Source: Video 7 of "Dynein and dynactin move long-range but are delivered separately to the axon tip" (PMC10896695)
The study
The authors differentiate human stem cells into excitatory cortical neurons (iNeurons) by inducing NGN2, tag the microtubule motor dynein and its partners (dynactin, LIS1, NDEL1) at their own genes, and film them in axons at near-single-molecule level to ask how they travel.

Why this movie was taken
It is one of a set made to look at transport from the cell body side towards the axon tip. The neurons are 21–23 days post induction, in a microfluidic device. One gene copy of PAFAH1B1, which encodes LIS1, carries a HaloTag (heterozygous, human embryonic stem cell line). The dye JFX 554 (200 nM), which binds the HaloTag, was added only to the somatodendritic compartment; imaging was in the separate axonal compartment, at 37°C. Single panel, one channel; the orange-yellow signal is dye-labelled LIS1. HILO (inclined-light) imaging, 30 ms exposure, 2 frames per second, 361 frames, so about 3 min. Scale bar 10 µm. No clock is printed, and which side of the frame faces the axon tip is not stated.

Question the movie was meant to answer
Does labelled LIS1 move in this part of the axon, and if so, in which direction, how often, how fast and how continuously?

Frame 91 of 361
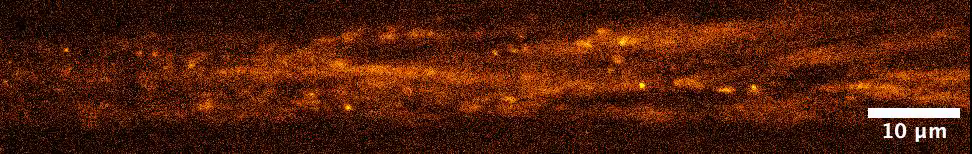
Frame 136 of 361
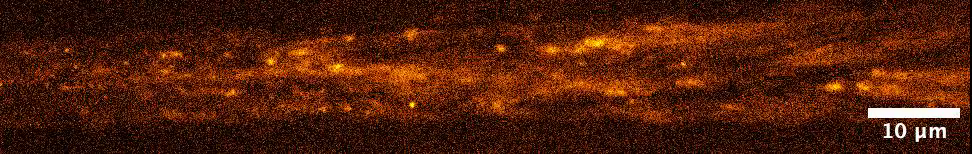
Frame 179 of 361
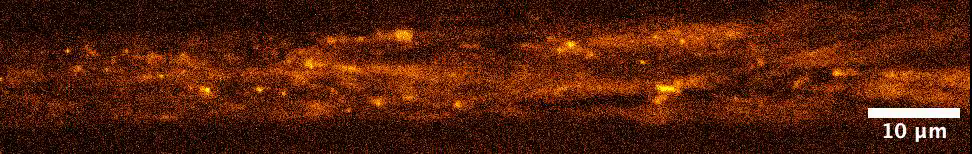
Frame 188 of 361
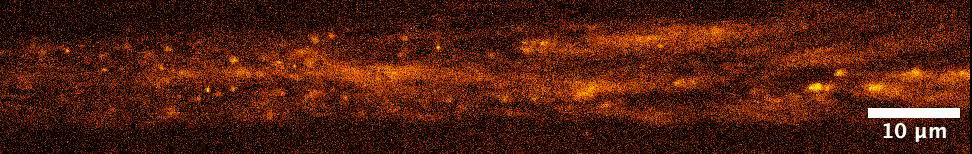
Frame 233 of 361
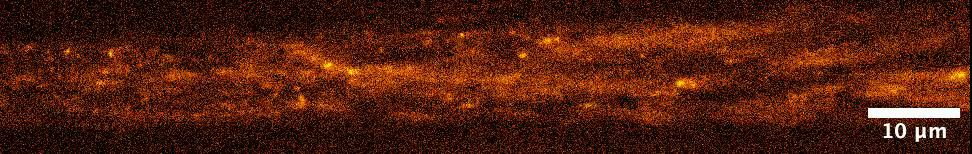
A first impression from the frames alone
LIS1 makes long, fast, one-way runs, at a pace of vesicle cargo and not of slow cytosolic transport. Seen: all six runs longer than about 10 µm go the same way, at 1.3-3.9 µm/s, the longest about 37 and 43 µm. Established: slow outward transport has been described for dynein in other neurons, and many kinesin-1 cargoes move near 1 µm/s, so 3-4 µm/s is fast. Inference: LIS1 is held for tens of micrometres on a fast vesicle class, probably kinesin-3-driven if the tip lies away from the punctum-rich end. LIS1 would then be shipped outward as a passenger, with dynein either inactive or absent. The movie shows neither the tip nor the motor.

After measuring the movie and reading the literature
Dynein's helper LIS1 rides fast down axons
In one movie of human axons, 12 of 13 long tracked runs of the dynein regulator LIS1 went the same way, mostly at 3-4 µm/s, as the source paper already reports.

LIS1 helps start dynein, the motor that carries cargo back to the cell body, so it must first reach the axon tip. The first reader saw long, fast, one-way LIS1 runs here and proposed a fast vesicle, probably driven by kinesin-3, with dynein inactive or absent.

What could not be tested comes first. This movie has no vesicle, motor or dynein label, no depletion and no second anterograde LIS1 movie to repeat it. The carrier, the kinesin and the state of dynein are therefore inference.

The fast runs themselves are seen. Among the brightest spots, 12 of 13 runs of 10 µm or more go right, and 11 of those 12 exceed 2.5 µm/s. Shuffling frame order yields at most one. One spot can be followed by eye from frame 53 to 77, about 46 µm at 3.8 µm/s, so the reader's 37 µm run is real and longer than stated. The 43 µm run is not confirmed: two tracked pieces have no visible link in frames 208-212.

Several measurements cut against a strict one-way reading. One leftward run passes, although it is not followable by eye. A looser threshold gives 43 right and 16 left, with nulls up to 14. Correlation at one second does not favour rightward at moderate speeds. The claim is therefore a strong rightward bias among bright, fast runs, not uniform direction for all LIS1. My search also favours fast runs.

Comparison movies mostly agree. Dynein has 37 rightward runs and none leftward, median 3.7 µm/s. Dynactin is slower at 1.9, though 10 of its 24 runs are fast. Retrograde LIS1 goes left in 10 of 12 runs. NDEL1 is mainly slow, but its fast class cannot be separated from crowding.

The source paper reports this as a main result: LIS1 at 3.67 µm/s anterogradely from 68 tracks in 5 videos, citing this movie, with kymograph, direction arrow and speed plots. It already names kinesin-3 and, equally, JIP1-assisted kinesin-1, and contrasts slow transport. The nearest other paper I opened, on kinesin-1 and dynein, describes slower events near 1 µm/s.

Fast anterograde transport is well supported. A kinesin-3 vesicle is not shown, and endosomes and lysosomes labelled in the same neurons have lower typical outward speeds. Dynein being absent fits poorly with its matching speed. Nothing beyond individual run lengths is new.

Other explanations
Chains of different spots: under 5% for 53-77 (continuous) and unlikely for the 20-spot tracks (null at most 1); likely enough for the 43 µm run to reject its full length. No faster LIS1 movie exists to settle the rest.
Tip at the left, so runs are retrograde: under 3%, for the orientation evidence.
Slow axonal transport: dynein events near 1 µm/s and net 0.01-0.1 µm/s do not fit 3-4 µm/s; may fit the 3 slow rightward tracks.
Microtubule-end tracking: about 0.1 µm/s, too slow.
Drift: excluded.
Dye or cleaved tag inside a vesicle: not excluded. NDEL1 with the same dye is mostly slow, but V8's fast class is near its null, so this control is weak.

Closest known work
PMC10896695 (opened; nearest): same movie, protein, direction, speed and kinesin options. Left as new: only individual run lengths such as 46 µm, a detail.
PMC4893161 (opened in passages): dynein outward by kinesin-1, events ~1 µm/s, slow net movement, with a minor vesicle pool mentioned; different protein and speed.
PMC4046564 (not opened, abstract): yeast Lis1 helps couple dynein to kinesin Kip2, in vitro.
PMC5703968 (not opened, abstract): LIS1-anchored dynein on short microtubules moved by kinesin.
PMC5187584 (not opened, abstract): local axonal synthesis of Lis1.

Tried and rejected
Whole-strand kymographs were too crowded for fast runs. Correlation at 0.5 s lag is broad both ways. 35 spots per frame raises the null to 9 (max 14). A first combined script printed nothing and was rerun in two parts. V9 was decoded at every second frame, so it cannot test chaining at a faster rate. Withdrawn from my first version: dynactin 'has no' fast component, NDEL1 'no fast runs', and percentages for kinesin type.

